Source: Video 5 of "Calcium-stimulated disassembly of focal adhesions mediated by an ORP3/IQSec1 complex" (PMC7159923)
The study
The authors work on how human cancer cells take apart their focal adhesions (attachments to the matrix) as they migrate. They test the roles of calcium, the Arf activator IQSec1 and the lipid transfer protein ORP3, using knockdowns, drugs and live imaging.

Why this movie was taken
To follow ORP3 and STIM1 together in one living MDA-MB-231 breast cancer cell before and after thapsigargin (1 µM). This drug blocks the SERCA pump, which empties calcium from the ER and leads to calcium entry from outside. Green is GFP-ORP3; red is mCherry-STIM1, an ER protein that senses store depletion. Three panels show the same cell: left, merge (labelled All); middle, green; right, red (both labelled Mono). Spinning disc confocal, fibronectin-coated dish, one frame every 15 s for 30 min; drug added 2.5 min after the start, about one-twelfth of the way through. The file repeats frames, and no clock is visible in the frames supplied. Scale bar 10 µm.

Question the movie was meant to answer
Does the distribution of ORP3 or of STIM1 change after thapsigargin, when and where, and how do the two signals relate to each other?

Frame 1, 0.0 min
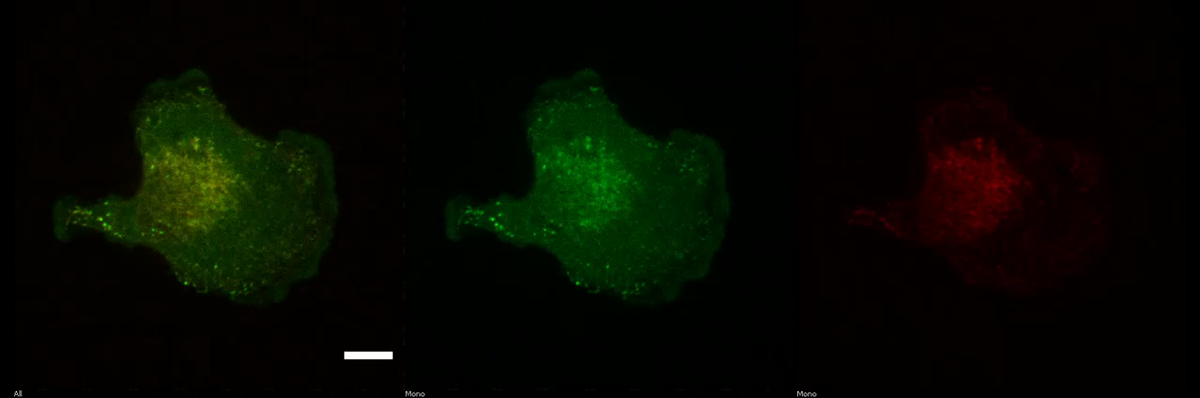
This is a spread breast cancer cell on fibronectin, with broad lamellae and a narrow process that is probably a trailing tail. Its ER stores calcium, which SERCA pumps in and which constantly leaks out. STIM1 spans the ER membrane and reads luminal calcium. In other cells, store depletion makes STIM1 cluster at ER-plasma membrane junctions and open Orai channels. ORP3 transfers lipids; its FFAT motif targets it to the ER and its PH domain to the plasma membrane, where PI4P and PI(4,5)P2 determine its binding (PMC10516806), so it can bridge the same two membranes. Thapsigargin will test whether store emptying and calcium entry recruit ORP3 to this interface, and whether it goes where STIM1 goes.

Before the drug, STIM1 is mostly in the dense central ER, with strands reaching into the process and only faint signal in the lamellae, as expected if stores are full. Much of ORP3 appears cytosolic: it fills the cell out to margins where STIM1 is barely detectable. It is also enriched over the central ER, though cell thickness could add to that overlap. ORP3 already forms puncta in the process and near the cell edges, and most of them coincide with a weak STIM1 spot, far more often than chance would give. They are therefore probably resting ER-plasma membrane contacts; some may lie near adhesions, but no adhesion marker is present to tell.

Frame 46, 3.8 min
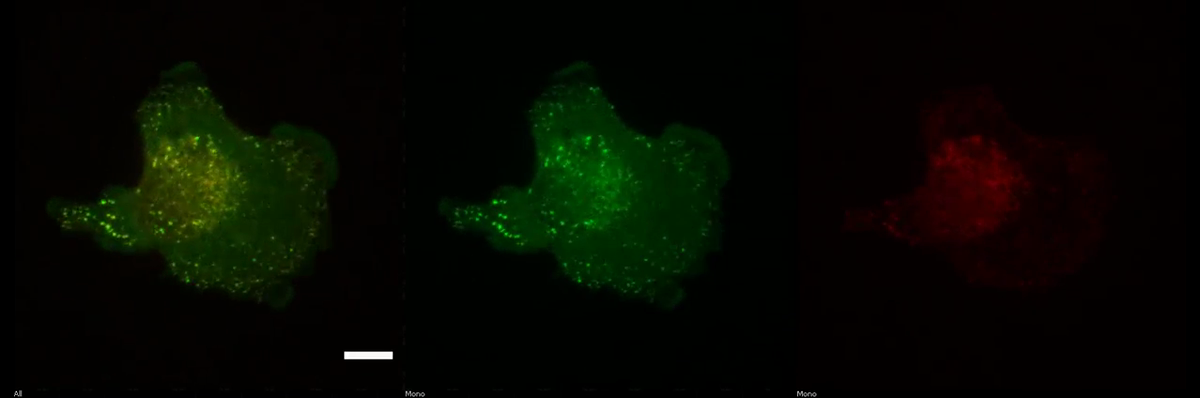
ORP3 begins to gather into clusters a little over a minute after thapsigargin. Bright puncta first outnumber those present just before the drug at about 3.5 min and have roughly doubled by 3.8 min, over the central ER, in the process and along the margins. Both proteins blur and the cell shifts slightly as the drug goes in, so the crisper ORP3 seen by 3.2 min is partly recovery of focus. The continued rise is not, because STIM1 stays soft in the same frames. Diffuse ORP3 in the lamella does not measurably dim, so only a small part of the cytosolic pool has been recruited, some of it onto sites that were already there.

STIM1 has not reorganized to match: it remains mostly central, its strands less distinct, with only a few spots at the base of the process. ORP3 therefore seems to start before STIM1 visibly clusters. Calcium leaking from the ER, or early entry, may be the trigger, possibly through PKC, which promotes ORP3 recruitment to the plasma membrane in other cells (PMC10516806). Calcium is not measured here.

The cell is also protruding: a thin fan of lamella widens the base of the process from about 10 µm at the start to nearly 14 µm. This spreading was under way before the drug, so it is probably ordinary motility.

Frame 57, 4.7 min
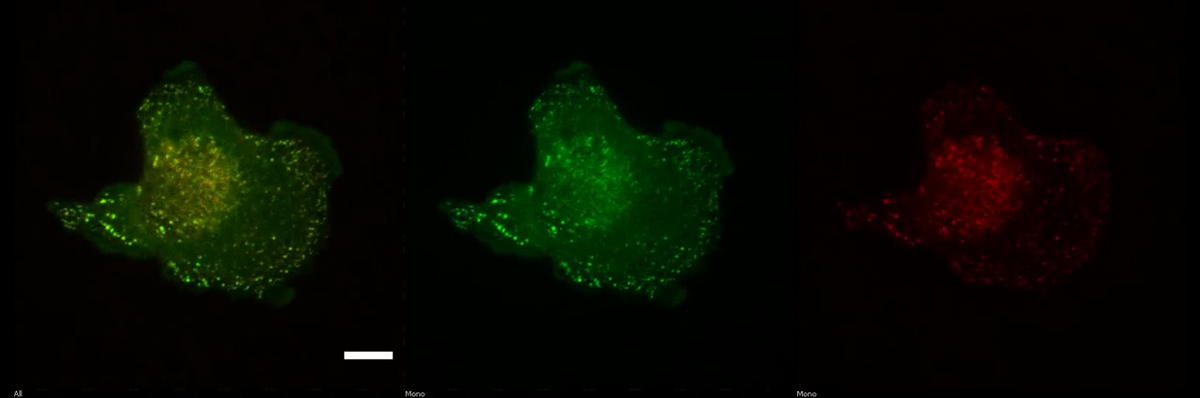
STIM1 now clusters, about two minutes after thapsigargin and some 35 to 45 seconds behind the first ORP3 gain. Faint STIM1 spots emerge at about 4.2 to 4.5 min, and by 4.7 min discrete puncta appear in the process, the lamellae and the central ER, with the rise steepening. In other cells, STIM1 that loses luminal calcium oligomerizes and is trapped where the ER meets PI(4,5)P2 in the plasma membrane (PMC5823543), so the ER here is probably now depleted enough to cross that threshold.

ORP3 puncta grow more numerous near the margins, while the brightest central ones soften. Many contacts now carry both proteins, suggesting that STIM1 arrives at or beside contacts ORP3 already occupies, although some new STIM1 puncta have no clear ORP3 yet. The order supports ORP3 not needing visible STIM1 clusters to begin gathering, though smaller STIM1 assemblies could precede it. Most ORP3, however, is still outside puncta.

The lamella at the base of the process keeps spreading, by about another micrometre, so early store emptying has not yet stopped protrusion.

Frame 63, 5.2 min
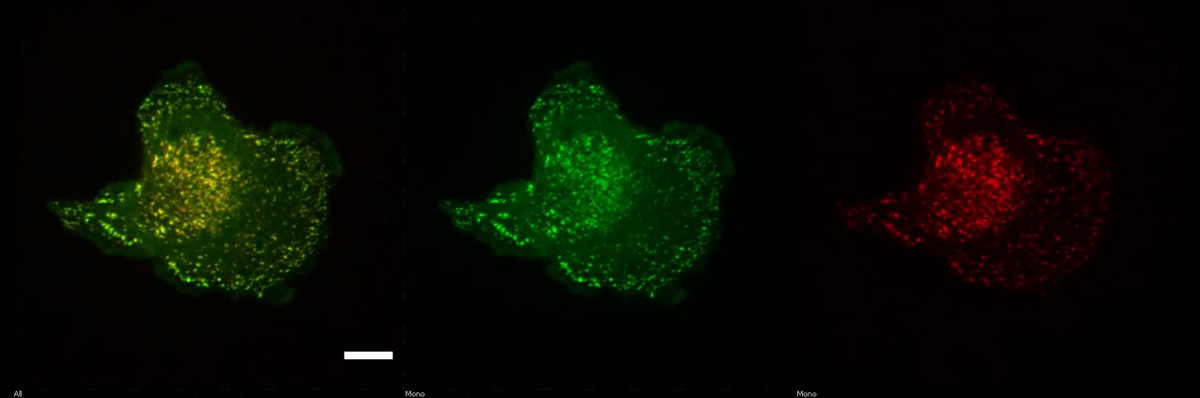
STIM1 clustering goes through its steepest phase all over the cell, a little over two and a half minutes after thapsigargin. Smooth central STIM1 breaks into dense, bright puncta by 5.2 min, while spots in the lamellae and at the base of the process brighten roughly in place and new ones appear around them. Cell body and lamella reach half of the rise together at about 5.0 min, the process slightly earlier, which suggests that stores empty throughout the ER at about the same time. The pattern fits STIM1 diffusing through the ER membrane and being captured at fixed contacts. The central puncta probably lie where ER meets the plasma membrane beneath the cell body, though one optical plane cannot prove it.

STIM1 now overtakes ORP3: it has made most of its gain, whereas ORP3 has made only about half of its own, although its puncta also sharpen over the centre and multiply along the margins. Overlap rises steeply. At many sites STIM1 is now bright where ORP3 was not evident half a minute earlier, so STIM1 is not simply filling in behind ORP3. The two proteins probably share contacts, perhaps as calcium entry reinforces ORP3 recruitment, but colocalization at this resolution does not show binding.

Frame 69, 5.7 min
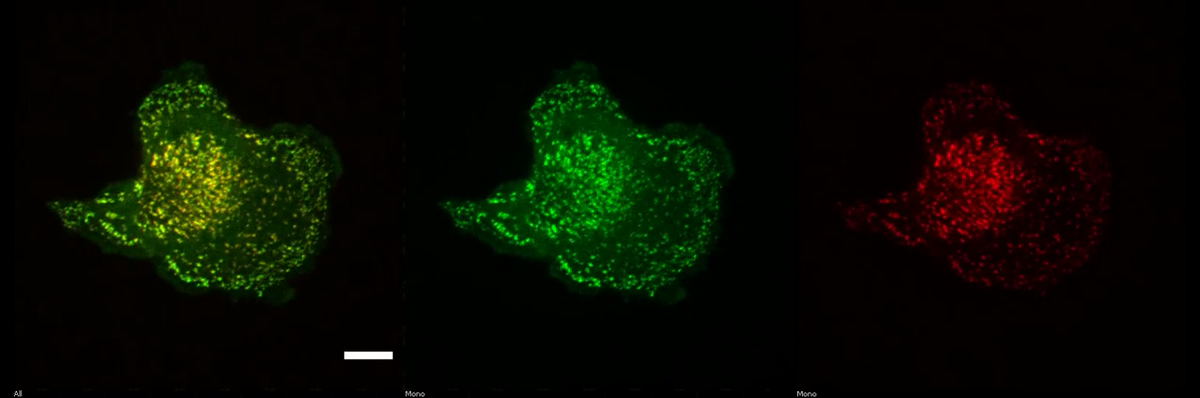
ORP3 makes a large share of its recruitment now, about three minutes after thapsigargin, in a cell whose STIM1 has already largely clustered. ORP3 puncta beneath the cell body and along the margins multiply and brighten from about 5.2 to 5.7 min, while STIM1 puncta become only somewhat denser and hold position. Most sites occupied by STIM1 half a minute earlier now carry ORP3 as well.

ORP3's first clusters preceded visible STIM1 clusters, but the bulk of its gain follows them. That two-step course suggests a small early response to calcium leaving the ER, then a larger one driven by store-operated entry, although slow loading after the first calcium rise would look similar.

Protrusion also stops: the lamella at the base of the process, which had widened steadily to about 15 µm, now holds its width. Calcium entry may be halting edge advance, but only the timing suggests it. The thin outermost rim of the lamellae keeps diffuse ORP3 with few puncta of either protein. The ER probably does not reach that far, which would fit ORP3 needing an ER partner such as VAP, not just plasma membrane, to form clusters.

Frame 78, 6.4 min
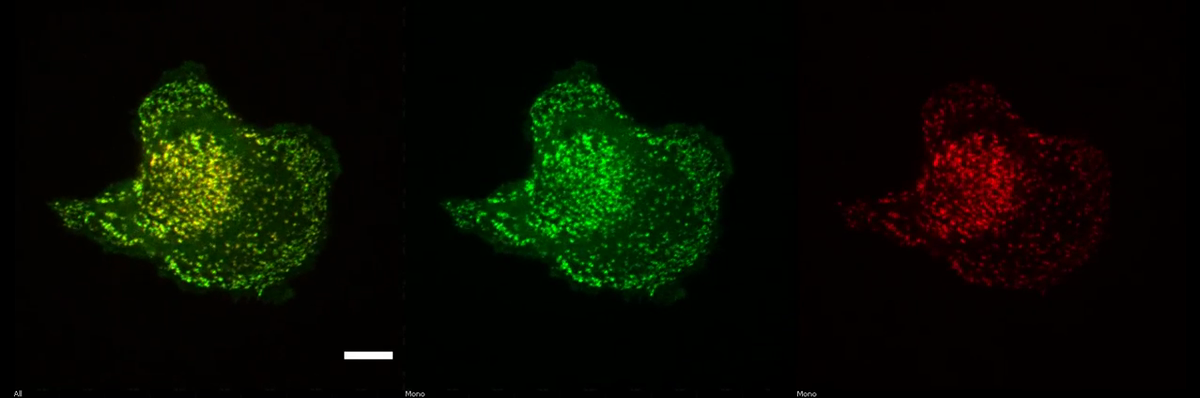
The contacts reach their fullest occupancy, nearly four minutes after thapsigargin. STIM1 hardly changes, and most puncta can still be matched to their sites over the interval. This stability suggests that the clusters sit at anchored ER-plasma membrane contacts rather than on fast-moving vesicles, although individual molecules could still be exchanging within them.

ORP3 goes on gaining for a little longer than STIM1. Its puncta brighten beneath the cell body and become more numerous in the lamellae, so overlap of the two proteins is now close to its greatest: nearly every STIM1 punctum carries ORP3, while part of the lamellar ORP3 puncta have little STIM1. ORP3 has not come off as it might after a brief calcium spike, so a sustained signal, perhaps calcium entry, probably holds it there; slow unbinding is also possible.

The lamella at the base of the process begins to draw back slightly, so the edge has gone from advance through pause to the start of withdrawal.

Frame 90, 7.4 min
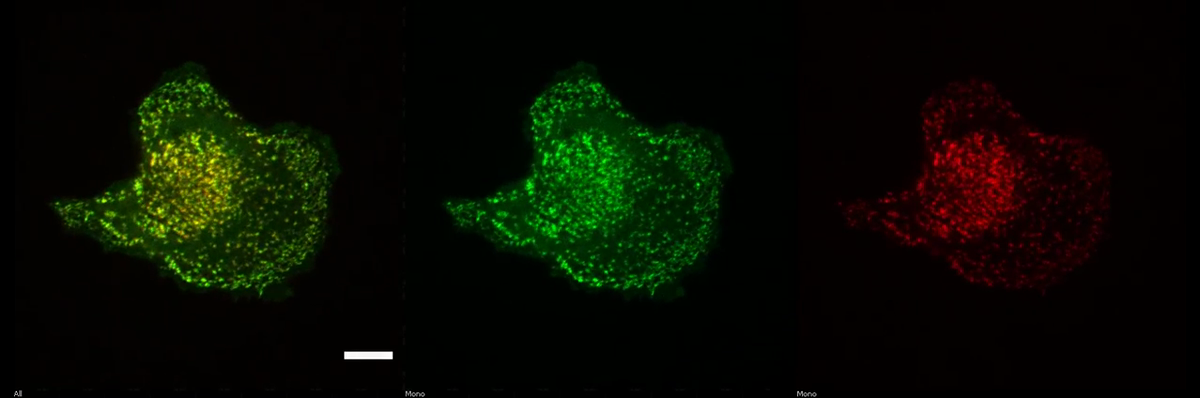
Both proteins begin to loosen beneath the cell body, nearly five minutes after thapsigargin. Central ORP3 and STIM1 puncta lose contrast by about the same fraction, roughly one sixth, so the balance between them there does not shift. An equal loss in the thick centre could be early release of both or slight movement of the basal membrane out of focus.

The lamellae are thin and make a better test. There ORP3 keeps almost all of its puncta with a small loss of brightness, and STIM1 slips slightly more. STIM1 may therefore be starting to leave its contacts although SERCA is still blocked, but one minute of change is too little to be sure. ORP3 and STIM1 puncta in the process largely keep their sites.

The edges give ground slowly: the lamella at the base of the process has narrowed by almost a micrometre from its widest. Calcium could be restraining protrusion, though ordinary motility is not excluded.

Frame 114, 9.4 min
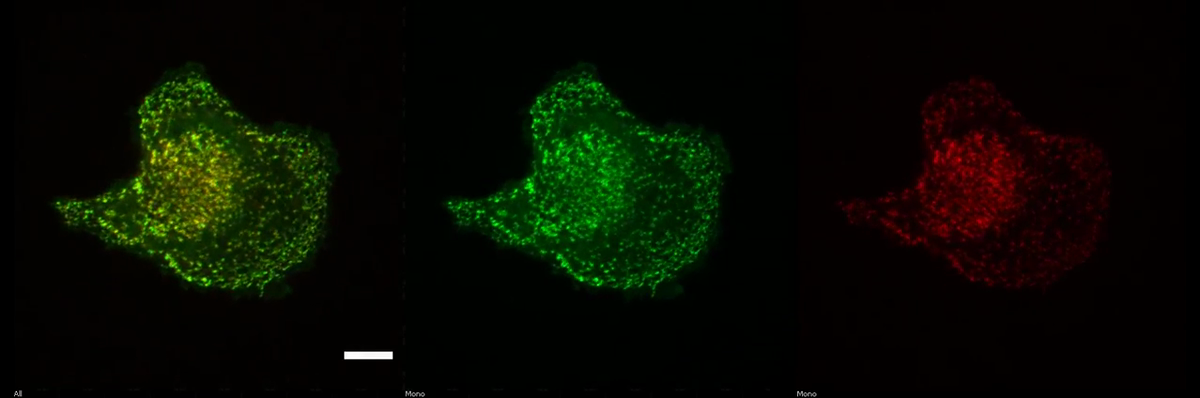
STIM1 is now leaving its clusters, about seven minutes after thapsigargin, while ORP3 stays on at the periphery. Lamellar STIM1 puncta fall in number by about a quarter and dim, yet ORP3 puncta in the same lamellae, in the same optical plane, keep their number and brightness. Focus therefore cannot explain the lamellar loss. Total lamellar STIM1 signal stays level, so bleaching does not explain it either; STIM1 appears to be returning from puncta to the wider ER.

Beneath the cell body both soften, STIM1 about twice as much as ORP3. Central ORP3 fades by 8.4 min and partly sharpens around 8.8 min, so focus probably adds fluctuations there.

Stores should remain empty with SERCA blocked, so refilling is not an obvious cause. Calmodulin can bind the lipid-binding end of STIM1 and may interfere with its targeting to junctions when calcium stays high (PMC8391525). Loss of plasma membrane phosphoinositides, perhaps through ORP3's own lipid transfer, would also weaken STIM1's anchor. Neither is measured. ORP3's retention suggests that the contacts themselves persist.

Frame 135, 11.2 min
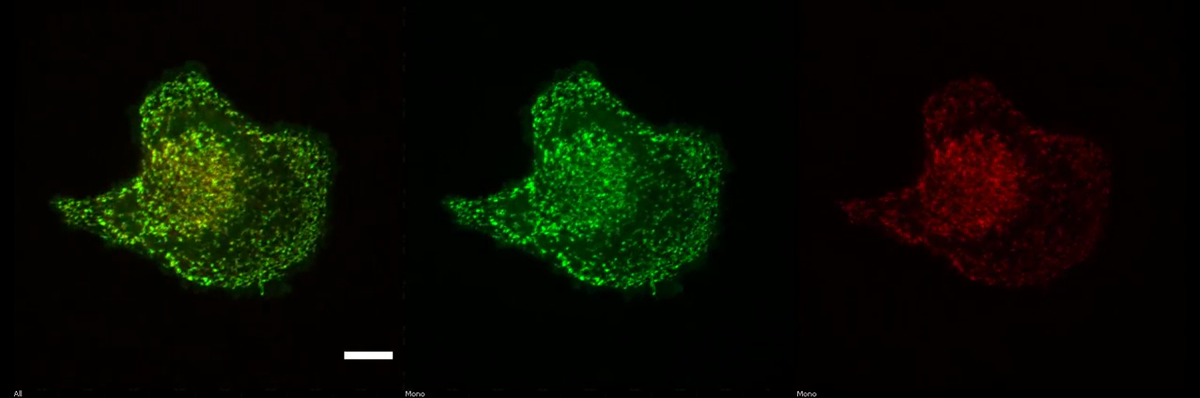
ORP3 and STIM1 now move in opposite directions, nearly nine minutes after thapsigargin. ORP3 puncta brighten along the margins, in the process and, to a lesser degree, beneath the cell body, some forming short chains, so ORP3 is not in general release. STIM1 puncta over the same interval keep dimming in every region, and about a quarter more of the lamellar ones are lost. A plane that sharpens ORP3 cannot be blurring STIM1, so STIM1 is probably truly dispersing from contacts. Its signal between puncta is higher than at its clustering peak, which fits return to the wider ER better than bleaching.

ORP3 also reaches farther out. Its puncta now lie within about 2 µm of the lamellar edge, whereas they stopped more than 3 µm short at the clustering peak, because the thin rim has withdrawn and contacts have filled in behind it. Faint linear rows persist in the lamellae, perhaps where contacts follow ER tubules, although neither ER nor microtubules are marked.

ORP3 retention thus does not depend on dense STIM1 clusters; continuing calcium entry, or stable binding to ER and plasma membrane partners, probably holds it.

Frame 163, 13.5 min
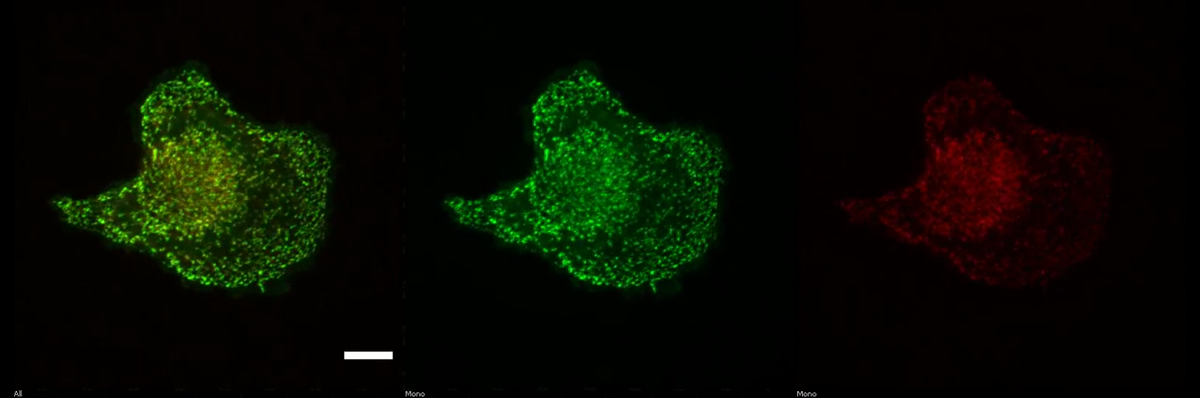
ORP3 keeps its peripheral contacts about eleven minutes after thapsigargin, while those beneath the cell body soften again. Central ORP3 puncta become finer and less distinct, with more haze between them from about 11.9 min. Along the margins and in the process, many bright puncta and small groups stay nearly in place, so individual contacts there last for minutes.

STIM1 continues to leave its clusters everywhere. Its lamellar puncta dim further although ORP3 beside them is unchanged, so a selective loss of STIM1 from shared contacts is still the best reading there. Beneath the cell body the two soften together, and slight membrane movement out of focus could contribute.

Some central ORP3 may be returning to the cytosol, but there is no cell-wide return to its diffuse pre-drug state. The signal or binding that retains ORP3 therefore probably outlasts both the initial calcium release and the peak of STIM1 clustering. If fewer STIM1 clusters mean less Orai opening, calcium entry may also be falling, but neither is measured. No large retraction accompanies this, only the modest withdrawal of the thin edges.

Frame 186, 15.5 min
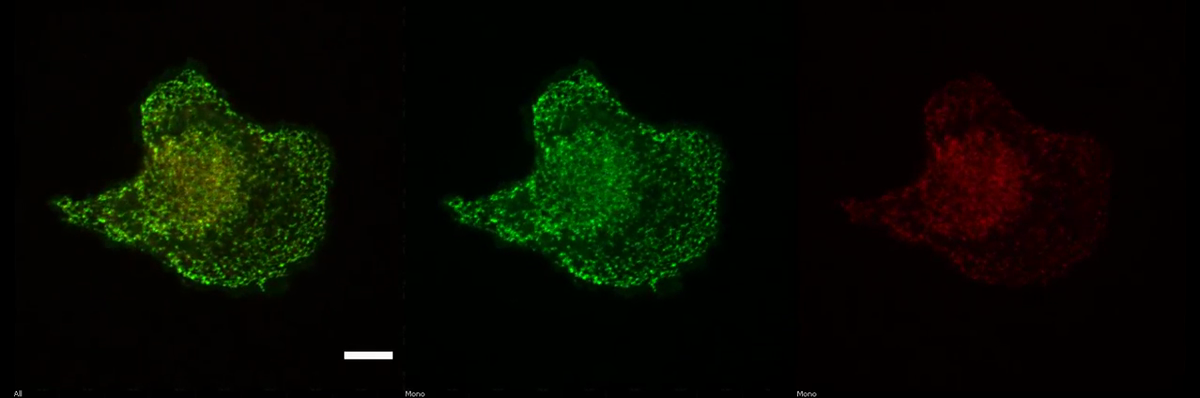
ORP3 keeps most of its peripheral contacts about thirteen minutes after thapsigargin, but its clustering is slowly weakening. Beneath the cell body, ORP3 puncta lose contrast by about a quarter through the interval and end as fine grains in a more even haze. Those along the margins and in the process largely hold their sites, though many look slightly smaller or dimmer by 15.5 min. The loss is thus no longer purely central, which makes slight membrane movement under the cell body a less complete explanation. Slow return of some ORP3 to the cytosol, GFP bleaching or a small focus change across the cell remain possible.

STIM1 continues to lose clusters, and its central signal is nearly as smooth as before the drug. Its weak lamellar puncta fade a little more quickly than ORP3's. Since stores should remain empty, this suggests that STIM1's hold on the plasma membrane side is failing rather than that the ER has refilled, although luminal calcium is not measured. The cell shows no large retraction.

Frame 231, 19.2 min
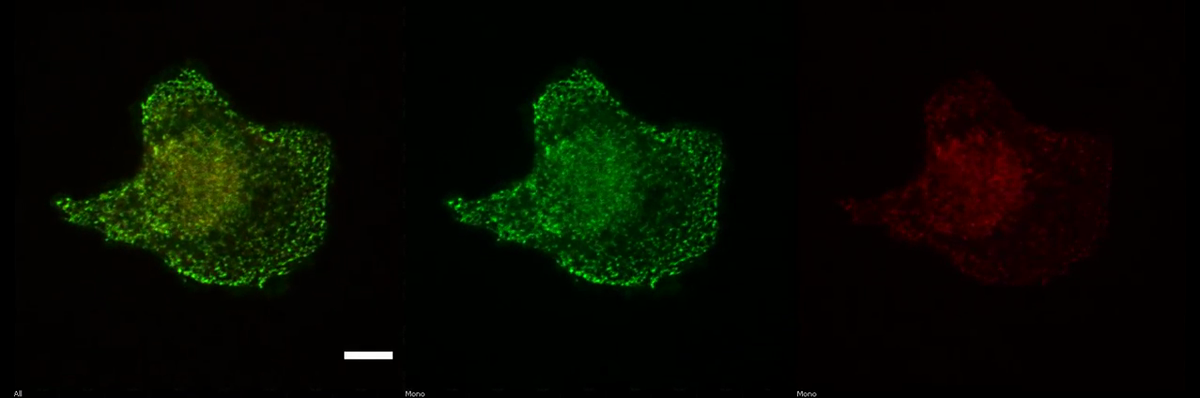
ORP3 contacts are becoming more confined to the cell edges, nearly seventeen minutes after thapsigargin. Beneath the cell body ORP3 softens into a fine, even haze, and puncta in the inner lamella, more than 8 µm from the edge, drop to a little over half. Puncta within 2 µm of the margin keep their number, and those at the tip of the process stay bright. Rather more than half of the peripheral puncta can be matched to their earlier sites, so the pattern persists while individual contacts slowly turn over or shift.

Contacts near the edge may retain ORP3 better, perhaps because plasma membrane phosphoinositides or local calcium entry persist there; neither is measured. Slight movement of the thicker centre out of focus would add to the gradient, but not to the loss in the thin inner lamella.

STIM1 clustering has largely reversed: its central signal is as smooth and about as bright as before the drug, with only weak puncta left in the lamellae. Overall STIM1 brightness is not below its pre-drug level, which argues against bleaching as the main cause. The outline shows no large retraction, though adhesion disassembly could occur without it.

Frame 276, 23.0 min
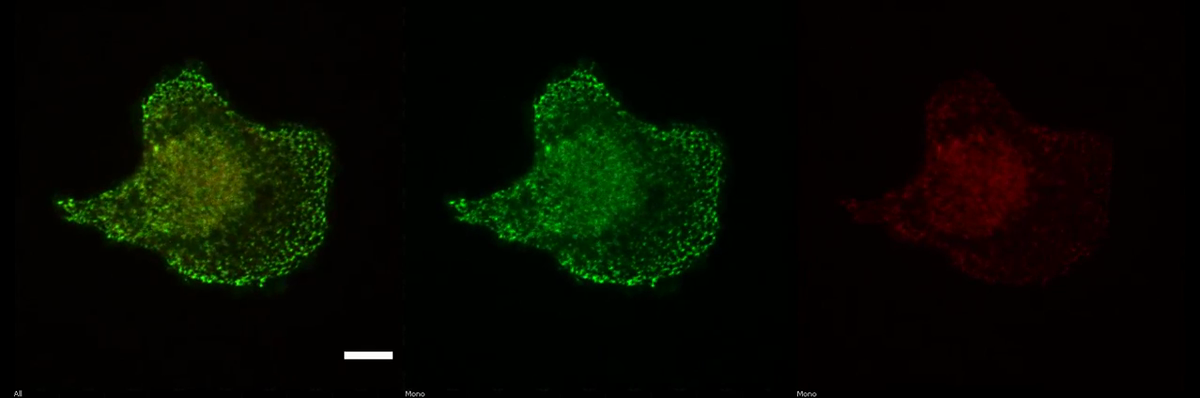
ORP3 remains held at contacts near the cell edges more than twenty minutes after thapsigargin, so its recruitment has far outlasted the three to four minutes it took to build. Puncta along the margins and at the tip of the process largely keep their brightness, and many keep their sites. Beneath the cell body the fine ORP3 grains blend gradually into a more even haze, and the inner lamella stays sparse, continuing the earlier trend without a sudden release.

STIM1 stays largely dispersed, with a smooth central signal and few weak puncta at the periphery, where ORP3 is strongest. Stores should still be empty, so the two proteins have come apart in time: ORP3 can hold contacts that have lost most of their clustered STIM1. GFP bleaching alone would not spare the edges, so some central ORP3 is probably also leaving. Residual calcium entry, or stable lipid and VAP binding, could hold the rest. The outline still shows no large retraction.

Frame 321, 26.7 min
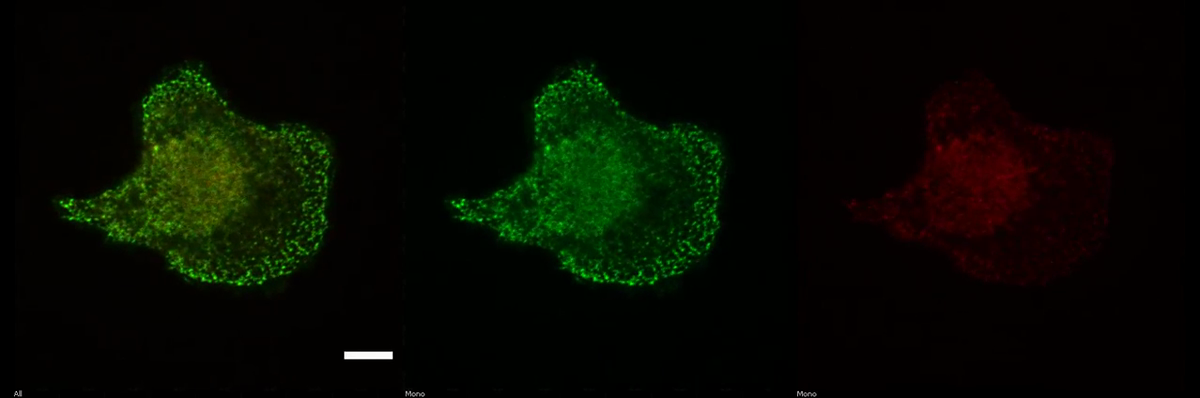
ORP3 stays at its edge contacts about 24 minutes after thapsigargin, and the system changes little. Puncta along the margins and at the tip of the process remain bright, some grouped into short chains, and about 60% can be matched to their earlier sites. Lamellar ORP3 weakens only slightly, so recruitment there is declining very slowly if at all. Beneath the cell body, the remaining ORP3 grains fade into an even haze, extending the earlier trend.

STIM1 is smooth centrally, with a hint of a fine strand at the edge of the central ER by about 26 min. A strand is what STIM1 spread along an ER tubule would look like, so it fits STIM1 dispersed through the ER rather than held in clusters, although an optical plane slightly above the contacts could contribute in the thick centre. Edge ORP3 thus persists where clustered STIM1 is barely detectable. The outline still shows no large retraction.

